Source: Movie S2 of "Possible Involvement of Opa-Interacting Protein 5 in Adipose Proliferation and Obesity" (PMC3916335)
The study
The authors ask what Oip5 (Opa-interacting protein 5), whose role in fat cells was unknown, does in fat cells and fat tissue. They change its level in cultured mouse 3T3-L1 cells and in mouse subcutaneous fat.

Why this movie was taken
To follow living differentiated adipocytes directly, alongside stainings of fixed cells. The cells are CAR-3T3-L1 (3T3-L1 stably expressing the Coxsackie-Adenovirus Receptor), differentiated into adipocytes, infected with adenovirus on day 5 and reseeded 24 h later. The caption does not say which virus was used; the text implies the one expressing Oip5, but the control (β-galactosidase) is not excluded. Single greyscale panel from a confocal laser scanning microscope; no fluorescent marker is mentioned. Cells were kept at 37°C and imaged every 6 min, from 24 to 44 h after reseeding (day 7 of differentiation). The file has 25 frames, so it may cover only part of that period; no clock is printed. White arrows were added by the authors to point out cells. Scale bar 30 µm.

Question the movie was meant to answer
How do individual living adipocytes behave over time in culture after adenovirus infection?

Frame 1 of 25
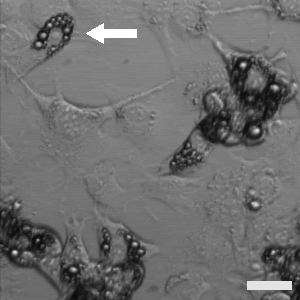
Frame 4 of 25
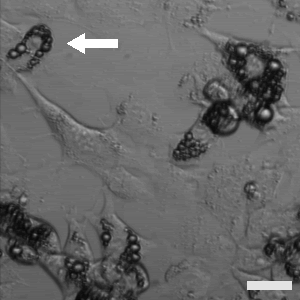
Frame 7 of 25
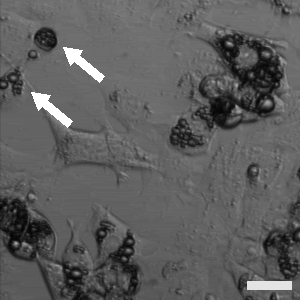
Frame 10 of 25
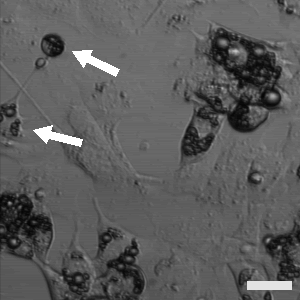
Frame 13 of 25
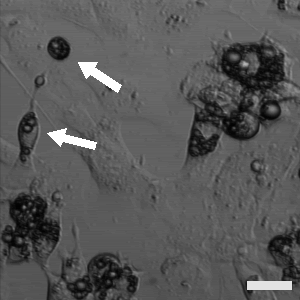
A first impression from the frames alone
A droplet-filled adipocyte separates into two lipid-bearing bodies without visible whole-cell rounding or a furrow. Frames: the cell crawls with a horseshoe of droplets around one clear region (1-4). The horseshoe breaks (5), one part compacts into a sphere around the clear region while the other is still spread (5-6), and the two are joined only by a strand at 7. Established: differentiated adipocytes are usually called post-mitotic, and ordinary mitosis in cultured cells normally includes rounding of the whole cell. Inference: division of a lipid-filled cell is likely what the authors mark. The order seen (one half rounds while the other stays spread and crawls) also fits traction-driven fission or fragmentation, or nuclear division completed earlier in a binucleate cell. Skipped time points could hide a brief mitosis.

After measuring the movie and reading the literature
A fat cell parts without rounding up first
In one event, what looks like a single fat-filled cell pulls apart into two fat-bearing bodies within about two frames, without the ball-like stage and pinching seen in both of the dividing cells of the companion movie, so this clip, shown by the authors as "cell division", probably does not record a mitosis.

What cannot be tested comes first: without nuclear or membrane labels, the movie does not show whether one or two cells, or one or two nuclei, were present at frame 1. It also gives a single event, with no repeat in the one other movie.

The arrowed fat cell in Movie S2 does come apart. For four frames it is a crawling horseshoe of droplets around one clear region. The arm tips then stretch away, and by frame 6 the rest is a 16.7 µm sphere while the other body stays spread. A strand with a large bead joins them until the lower body draws the bead in at frames 16-18. None of frames 1-7 shows a whole-cell sphere or symmetric furrow.

Could a mitosis hide between frames? In Movie S1, 2 of 2 dividing cells are spheres for at least four frames before becoming two. The two movies lose similarity at nearly the same rate per frame (0.86 and 0.85), and the measure would notice a doubled interval (0.77). The steps 4-to-5 and 5-to-6 match as well as any others (0.89 and 0.87), whereas a five-frame gap would give about 0.69. A division like those in S1 would therefore not fit. Three cautions remain: frame times are not printed, S2 objects move somewhat more at long lags, and two controls are few.

What separated is less certain. The lower body has its own clear zone and is at least as large as the sphere when round, which favours two cells already present, perhaps late sisters or touching neighbours. Against that, only one nucleus-like region and no boundary are seen at first, and a cell in S1 pushes out large lobes, so loss of a fragment by one cell is nearly as likely. A binucleate cell splitting is possible. The sphere's failure to spread does not help, since S1 daughters also stay compact.

The paper presents the clip as adipocyte division and describes no mode; its EdU and FABP4 stainings show DNA synthesis in adipocytes but not this event. S1 does support division of droplet-bearing cells; S2 adds little. Mitosis of lipid-filled 3T3-L1 cells and binucleate adipocytes are already published, as is delayed parting of fibroblast daughters by tension after re-adhesion. These cells were reseeded a day earlier, which makes delayed parting plausible, though that is inference. The result is one unlabelled case of a known kind, useful as a caution against reading every separation as mitosis.

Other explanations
(a) Fragmentation of one cell with one nucleus (about 33%): the nucleus stays with the sphere and the arm tips crawl off as cytoplasm. For: one clear region at frames 1-4, kept by the compacting half at 5 and 8; 1 S1 cell (frames 19-34) pushes out and retracts droplet-bearing lobes. Against: the lower body is as large as the sphere and has its own clear zone; in S1 no lobe detached.
(b) Fission of a binucleate adipocyte (about 15%). For: similar body sizes; binucleate 3T3-L1 adipocytes are documented. Against: a second nucleus is never seen in frames 1-4.
(c) Mitosis hidden between frames (about 10%). Test run: 2 of 2 S1 divisions show at least four round frames (arrowed cell round at 21-24, 23.8-24.5 µm, furrow at 25, two bodies at 26; lower-edge cell round at 25-29, two at 30, partly cut by the edge). Frame spacing is similar by decorrelation: lag-1 match 0.86 (S2) and 0.85 (S1); doubling the lag in S1 gives 0.77, so the test detects a twofold change; and no missing block lies at 4-to-5 or 5-to-6. The clear region persists at frames 4 and 5. Against this exclusion: true times are not printed; at lags 6 and 8 S2 objects move somewhat more (9.4 and 11.1 px against 8.1 and 9.0); only two controls.
(d) Splice, drift or focus artefact (<3%): a check.

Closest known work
Nearest for the cells: PMC5407891 (opened): differentiated 3T3-L1 cells with droplets filmed dividing (2 min per image), reported as mitosis, plus binucleate adipocytes. Same cells and claim; the passages read do not describe separation without rounding.
Nearest for the behaviour: PMC6702736 (opened): BJ fibroblast daughters stay joined by a septin-stabilised bridge after detachment and part hours after re-adhesion by tension ("cytofission"). Differs: fibroblasts, after a known mitosis.
PMC2645504 (opened): model of crawling and cytofission, citing Dictyostelium torn into fragments uncoupled from the cell cycle.
PMC12095275 (opened): liposecretion, and Sugihara 1987 as cited there on asymmetric or even splitting of adipocytes; there one coated large droplet is shed, here both bodies hold many droplets.
PMC9142539, PMC11394378: seen in search only.
Left as new: one unlabelled example in a droplet-filled 3T3-L1 adipocyte.

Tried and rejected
Missing or spliced frames at the event: no sign. Strand as a midbody bridge: the bead is 7-8 µm and is withdrawn with the lower body. Clear-patch brightness as a test for a nucleus: 0.82-0.96 of background in the lower body against 0.84-1.13 in the first clear region, overlapping, not decisive. Area as proof of one parent: about 1230 px before, 1270 px after, but projected area is not volume and the edge cuts the body. Failure to respread as a sign that the sphere is not a daughter: withdrawn, because S1 daughters, although they put out protrusions from frames 30-36, also stay compact and return to round as late as frames 36-50. Literature search found no direct report of traction fission in adipocytes among titles and abstracts.

